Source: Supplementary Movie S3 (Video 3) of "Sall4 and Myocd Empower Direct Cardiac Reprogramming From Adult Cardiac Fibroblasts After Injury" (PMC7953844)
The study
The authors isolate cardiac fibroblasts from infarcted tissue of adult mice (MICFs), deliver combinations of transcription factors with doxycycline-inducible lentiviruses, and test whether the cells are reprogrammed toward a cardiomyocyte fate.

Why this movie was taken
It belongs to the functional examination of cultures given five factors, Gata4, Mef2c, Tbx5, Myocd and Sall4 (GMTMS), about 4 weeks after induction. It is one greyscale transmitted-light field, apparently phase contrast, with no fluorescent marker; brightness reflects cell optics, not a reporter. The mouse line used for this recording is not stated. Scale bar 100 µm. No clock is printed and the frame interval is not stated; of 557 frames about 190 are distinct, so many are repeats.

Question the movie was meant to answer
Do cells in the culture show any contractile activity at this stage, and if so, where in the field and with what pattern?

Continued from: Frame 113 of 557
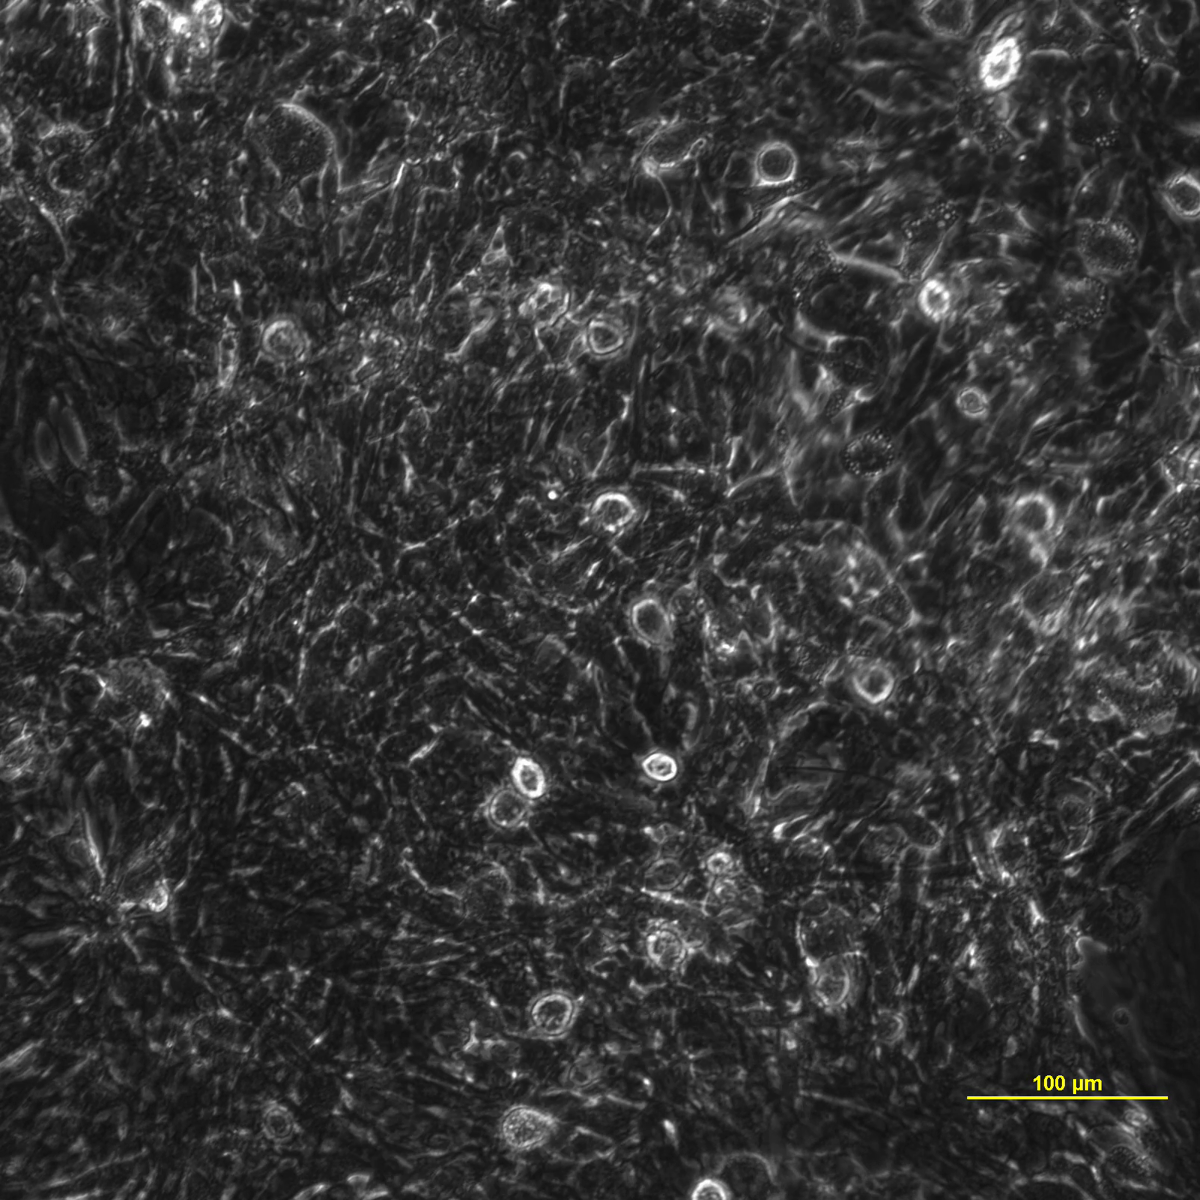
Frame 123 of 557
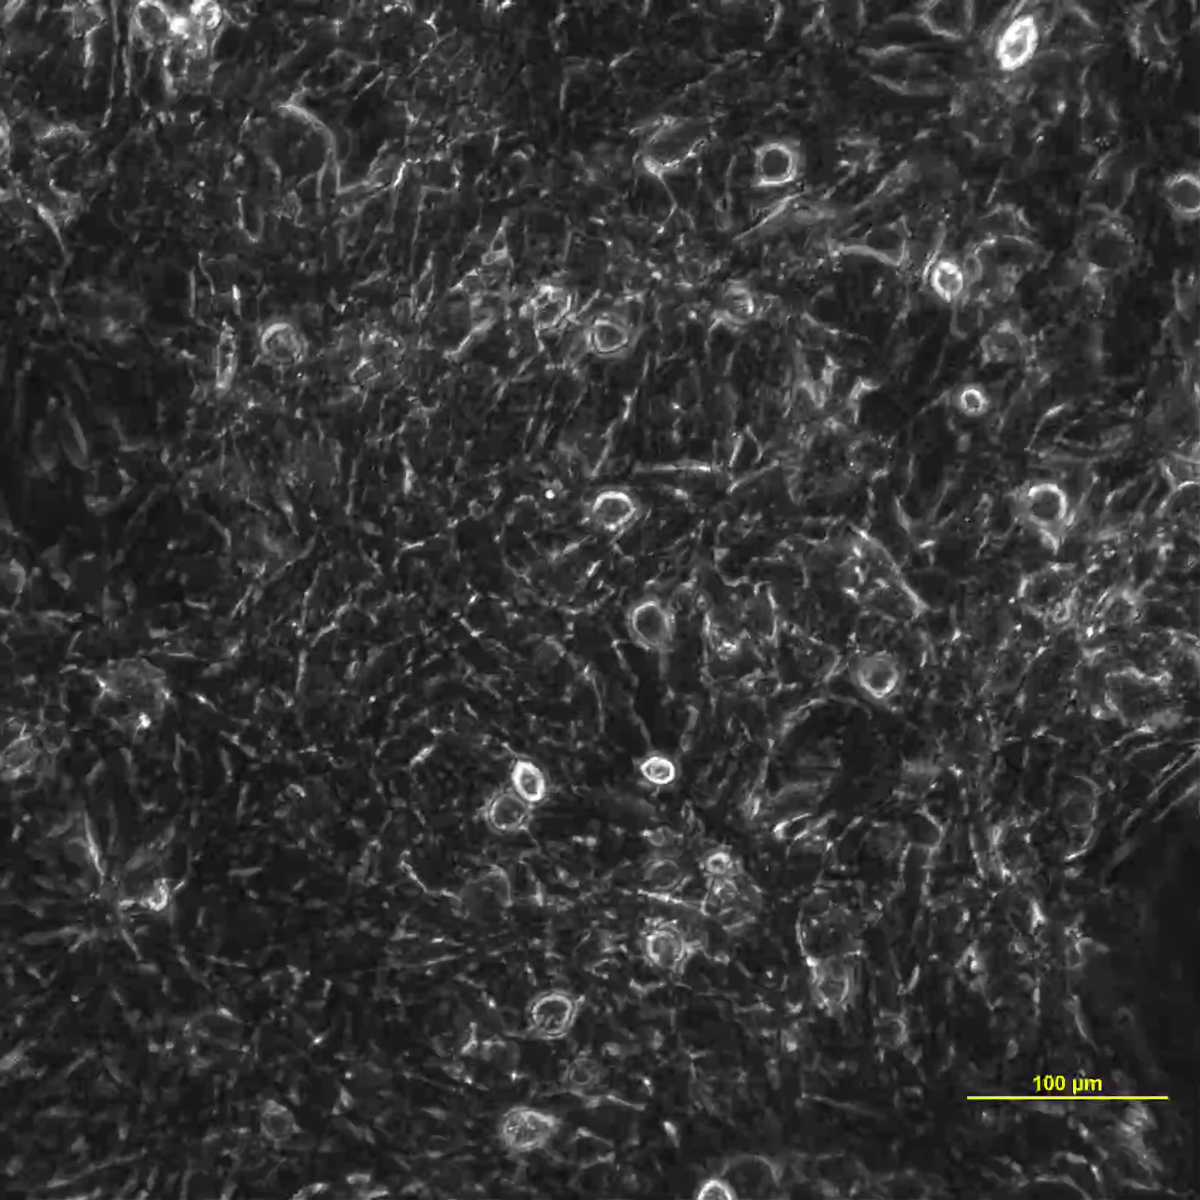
The upper-right tissue now relaxes, so the second cycle ends as the first did, with the left side contracting first and the upper-right region last. The upper-right cells let go in a single step, one picture after their deepest pull. Three rounded cells there move about 8-13 µm up and outward, and a fourth nearer the centre moves about 4 µm. As contractile force falls, stretched matrix and passive neighbours probably supply the recoil.

One small rounded cell among them hardly shifts but becomes smaller and crisper, so it may sit at another height or be loosely attached; compression limits reading finer texture.

The lower-centre cells slip only about 1-2 µm, mostly downward, and the left-hand fan stays long. That repeated small give supports the earlier idea that the upper-right contraction tugs them. The release is larger than the first cycle's 4-6 µm, but one picture every nine frames may have caught different phases, so a stronger beat is not established.

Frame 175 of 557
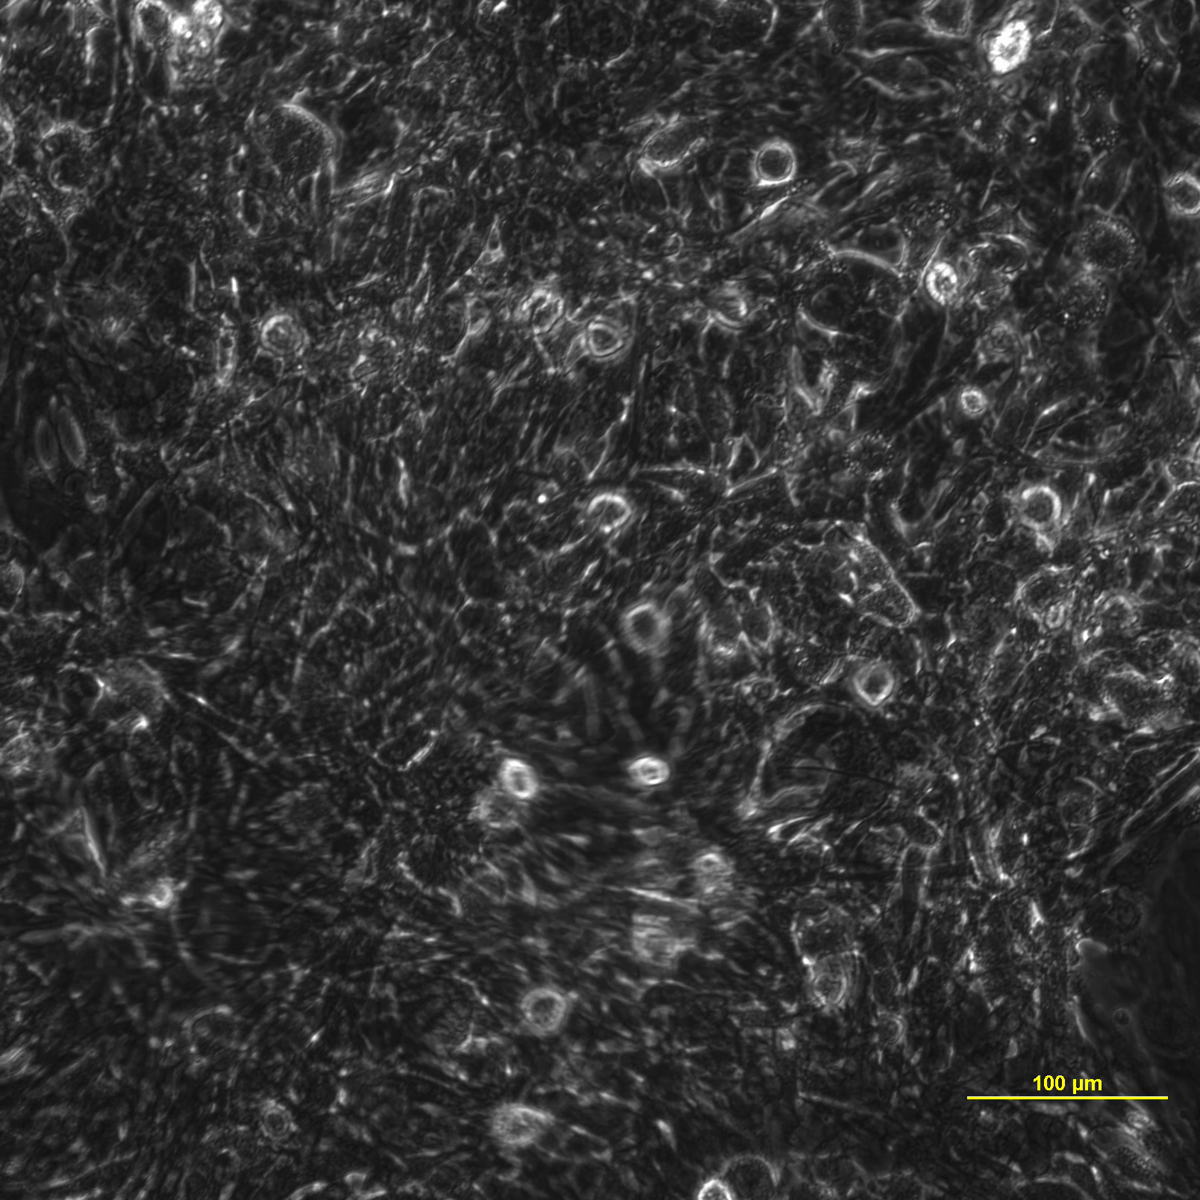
The culture rests and then starts a third contraction, again from the left margin, while the upper-right follower stays quiet. Most of the interval is slow: the lower-centre cells settle by 1-2 µm, and upper-right cells creep 2-4 µm back toward the centre. That inward creep suggests the last release overshot and the stretched sheet is settling.

Upper-left tissue then moves about 3-4 µm left and down, and the fan about 2 µm left and up, before the lower-centre cells stir. One picture later the left side swings back right by several micrometres, while the lower-centre cells jump 2-4 µm left and the fibres around them smear, probably because they moved during the exposure. The fan is smeared too as it slides about 3 µm right. Tissue to the right stays crisp, so the shortening is still confined to the left half, probably between the fan and the lower-centre cells.

This left-margin onset follows the previous one by about 65 frames, against 83 before it, so contraction is recurrent and spontaneous but not evenly spaced.

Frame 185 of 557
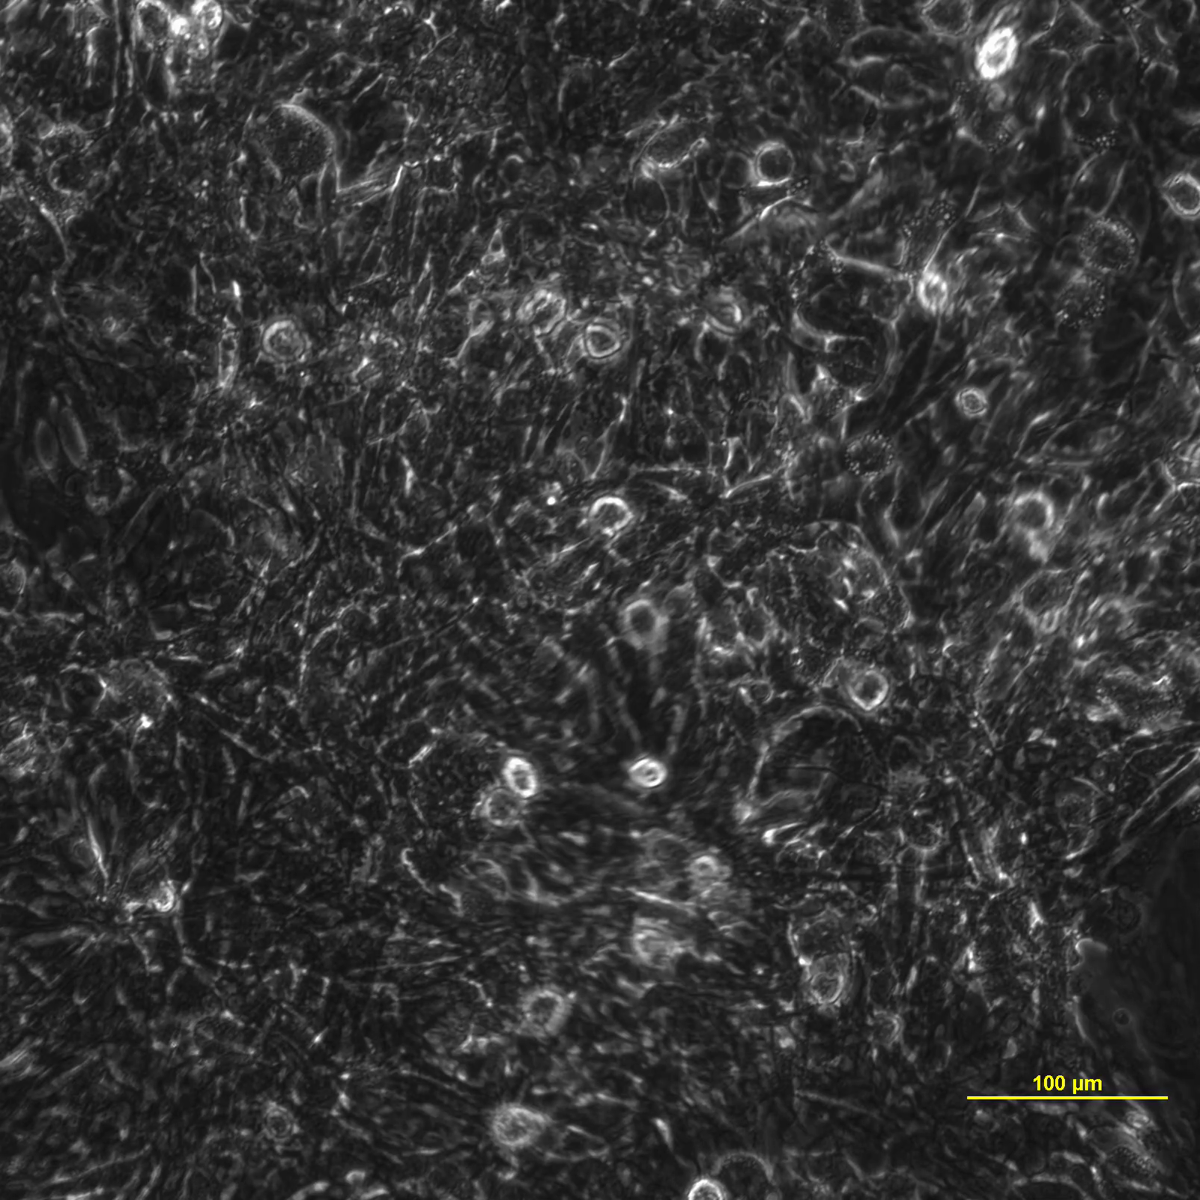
The upper-right tissue contracts again, and for the third time its pull follows activity that began on the left. In one step, rounded cells there move about 5-8 µm down and toward the centre, while the fibres around them blur. Cells nearer the centre move about 1-4 µm, and one in the upper left shifts about 3 µm the opposite way, toward the middle. This convergence fits active shortening that draws in a shared sheet, not stage drift. The small rounded cell among them again stays almost still but changes sharpness, supporting its looser attachment or different height.

The lower-centre cells stay pulled to the left, and those further right move up to 3 µm more. The fan has slid further toward them. The lower-left tissue is therefore still shortened, and its contraction overlaps the new one, forming a band of convergence from the lower centre to the upper right.

The recurring order strengthens the case for linked activity without distinguishing electrical coupling from stretch.

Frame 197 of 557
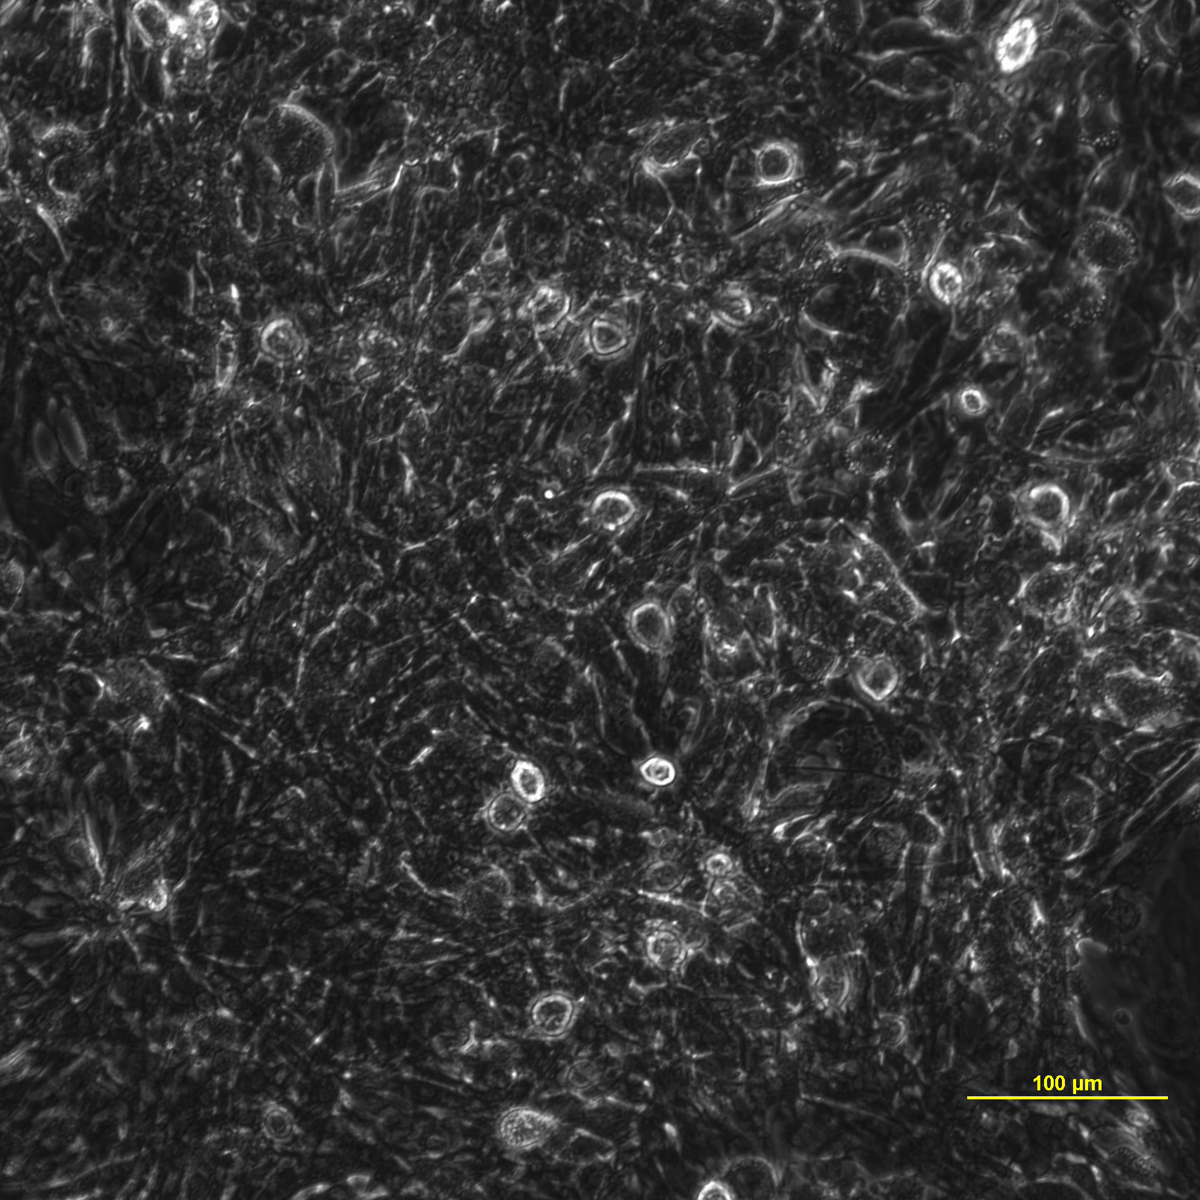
The third contraction ends in the same order as the earlier two: the lower-left tissue lets go first, then the upper-right. The lower-centre cells spring about 5-7 µm to the right and their smeared fibres sharpen, while the upper-right sheet stays drawn in and slides a few micrometres after them, as if freed from a leftward tug. One picture later the upper-right tissue releases in a single step. Rounded cells there move about 7-9 µm up and outward, and a cell in the upper left slips about 1 µm. Falling contractile force and elastic recoil of the stretched sheet would explain such quick returns. The two contractions thus overlapped, with staggered releases.

The small rounded cell barely slides but becomes crisp again as its surroundings relax, suggesting that the beating sheet changes height. Three similarly ordered cycles make chance alignment of unrelated twitchers less likely, but neither excitation spreading through gap junctions nor stretch coupling can be singled out.

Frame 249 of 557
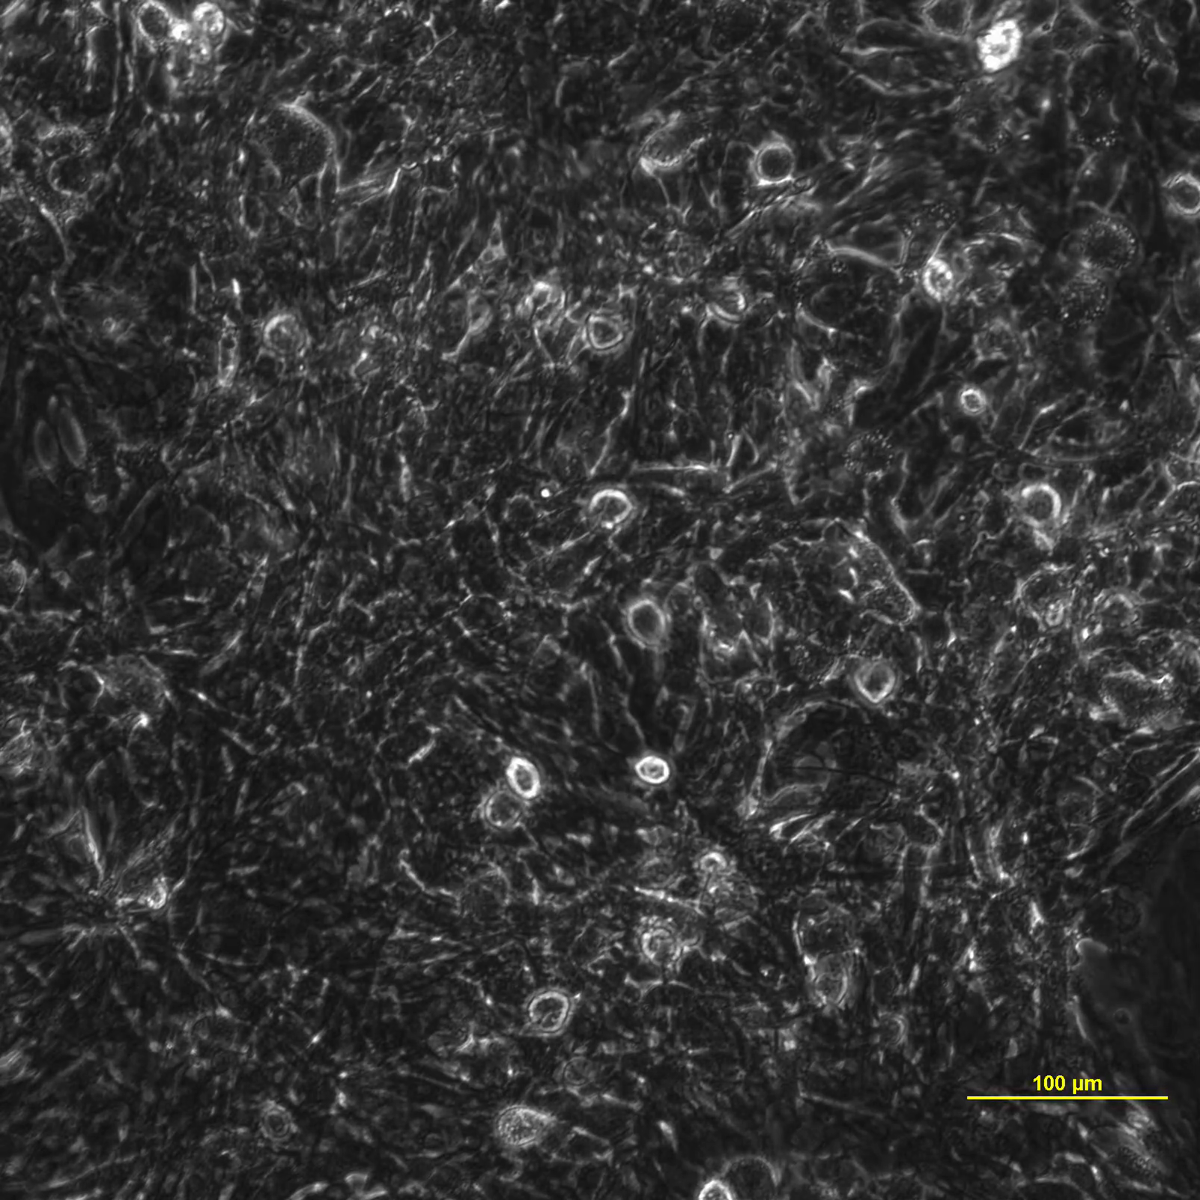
The culture rests and then begins a fourth contraction, which starts in the upper-left tissue and runs along the top of the sheet to the upper right. During the rest, the upper-right cells creep about 3 µm inward and the lower-centre cells less than 1 µm, as elastic matrix and passive cells settle. The upper-left tissue and the fan then move 1-2 µm up and left. One picture later, cells in the upper left close on a focus below the top margin.

Only after that does the top rounded cell of the upper-right tissue jump about 6 µm toward the centre line, about 8-9 µm in all, while tissue between it and the upper left also moves up and left. A rounded cell nearer the centre barely moves, which argues against drift. The small rounded cell again stays put.

The lower-centre cells have shifted only about 1 µm. Their lead over the upper-right tissue is therefore lost, but the left side still moves first. This left-side onset follows the last by about 65 frames. A change in the path of spread, rather than a new pacemaker, could explain the altered order.

